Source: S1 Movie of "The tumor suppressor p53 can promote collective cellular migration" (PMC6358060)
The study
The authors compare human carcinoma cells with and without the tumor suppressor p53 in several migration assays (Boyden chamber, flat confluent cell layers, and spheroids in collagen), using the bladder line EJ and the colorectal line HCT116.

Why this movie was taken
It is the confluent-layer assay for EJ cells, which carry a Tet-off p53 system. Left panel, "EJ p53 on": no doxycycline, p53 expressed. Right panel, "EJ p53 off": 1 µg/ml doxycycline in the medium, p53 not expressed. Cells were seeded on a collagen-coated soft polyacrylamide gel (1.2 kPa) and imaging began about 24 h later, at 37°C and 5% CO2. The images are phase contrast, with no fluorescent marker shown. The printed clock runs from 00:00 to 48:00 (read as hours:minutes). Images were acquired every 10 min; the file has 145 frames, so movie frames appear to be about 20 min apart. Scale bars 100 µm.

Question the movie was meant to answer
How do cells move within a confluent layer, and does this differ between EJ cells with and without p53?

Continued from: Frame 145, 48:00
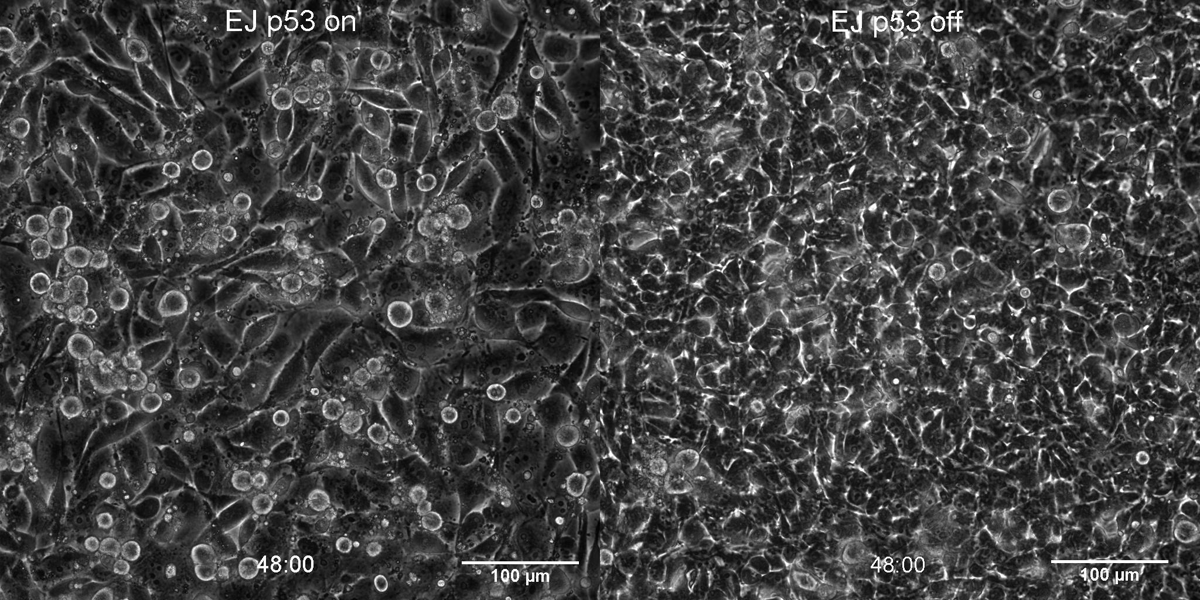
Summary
Both EJ layers stay closed for 48 hours, yet their cells keep moving. Each cell probably grips the collagen and pulls with actomyosin while loosening and re-forming contacts, so neighbours exchange places without leaving lasting gaps. The p53-expressing cells switch between broad and spindle shapes and draw out processes of roughly 100 µm (10:00, 34:20, 36:40). They form fans and parallel stacks that usually last one to several hours (15:20-17:00, 22:20, 24:40, 36:40), then break up. Some divide (likely examples at 07:20-08:00, 09:00-09:20, 20:20-21:20, 38:00-39:00 and 44:40-45:40); others round up and respread, or fragment and probably die.

The cells without p53 begin as a slightly denser, mixed sheet with some very large, flat cells. Compact cobblestone predominates by 07:00, and small, bright-edged cells fill almost the whole layer by 36:40-48:00. They divide too (17:40-18:40, 28:00-29:00), and likely daughters can flatten back into the sheet within an hour. Proliferation with little loss probably raised the density, leaving each cell less room to stretch.

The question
The movie answers largely. Cells in both layers move by local rearrangement: velocities are shared over only a cell or two, and motion at one place mostly changes direction within an hour. The p53-expressing layer moves faster throughout. Its median local speed rises from about 6 to 8-10 µm per hour, while the layer without p53 slows from about 4 to 2, so the ratio widens from roughly 1.6 to 4. Areas away from round cells show the same gap. The paper's companion HCT116 layers show the same direction (mean near 6 µm per hour with p53, 3 without).

The cause is less clear. The number of cell-sized domains hardly changes with p53 and rises by about 14-23% without it, so crowding probably contributes to the slowing. Yet the gap exists from the start, when density differs by only about 15%, and persists in areas with similar spacing between cell edges, so crowding may not be the whole cause. p53 could also act on adhesion, contractility or cell size; in EJ cells with regulated p53, its induction arrests growth and brings on senescence (PMC2864751). One field per condition, without a doxycycline-only control, cannot separate these. Tracked nuclei at matched density, with proliferation blocked, would.

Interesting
1. Round cells accumulate above the p53-expressing layer but become sparse without p53: counts go from about 18 to 45 with p53 and from about 27 to 5 without. The sheet that starts with more ends with far fewer. p53 may favour detachment or death, or the denser layer may reabsorb loose cells more readily. I am confident of the pattern, not its cause. Annexin V, cleaved caspase-3 and replating of collected round cells would test this.

2. Many p53-expressing cells round up and respread without visible division (17:20-19:00); one contracts by 19:40 and is flat again by 22:20, so adhesion may be reversible under crowding. I am moderately confident, but 20-minute sampling could miss division. Histone-GFP with a paxillin reporter would distinguish the two.

3. Cells without p53 grow brighter at their edges as they pack and slow, and their very large, flat cells become hard to find (27:00-48:00). They may thicken, pile into layers or squeeze large neighbours out or underneath. The packing is clear, the layering a guess. Confocal height maps with membrane and nuclear labels, plus a proliferation block, would test both layering and the role of crowding.

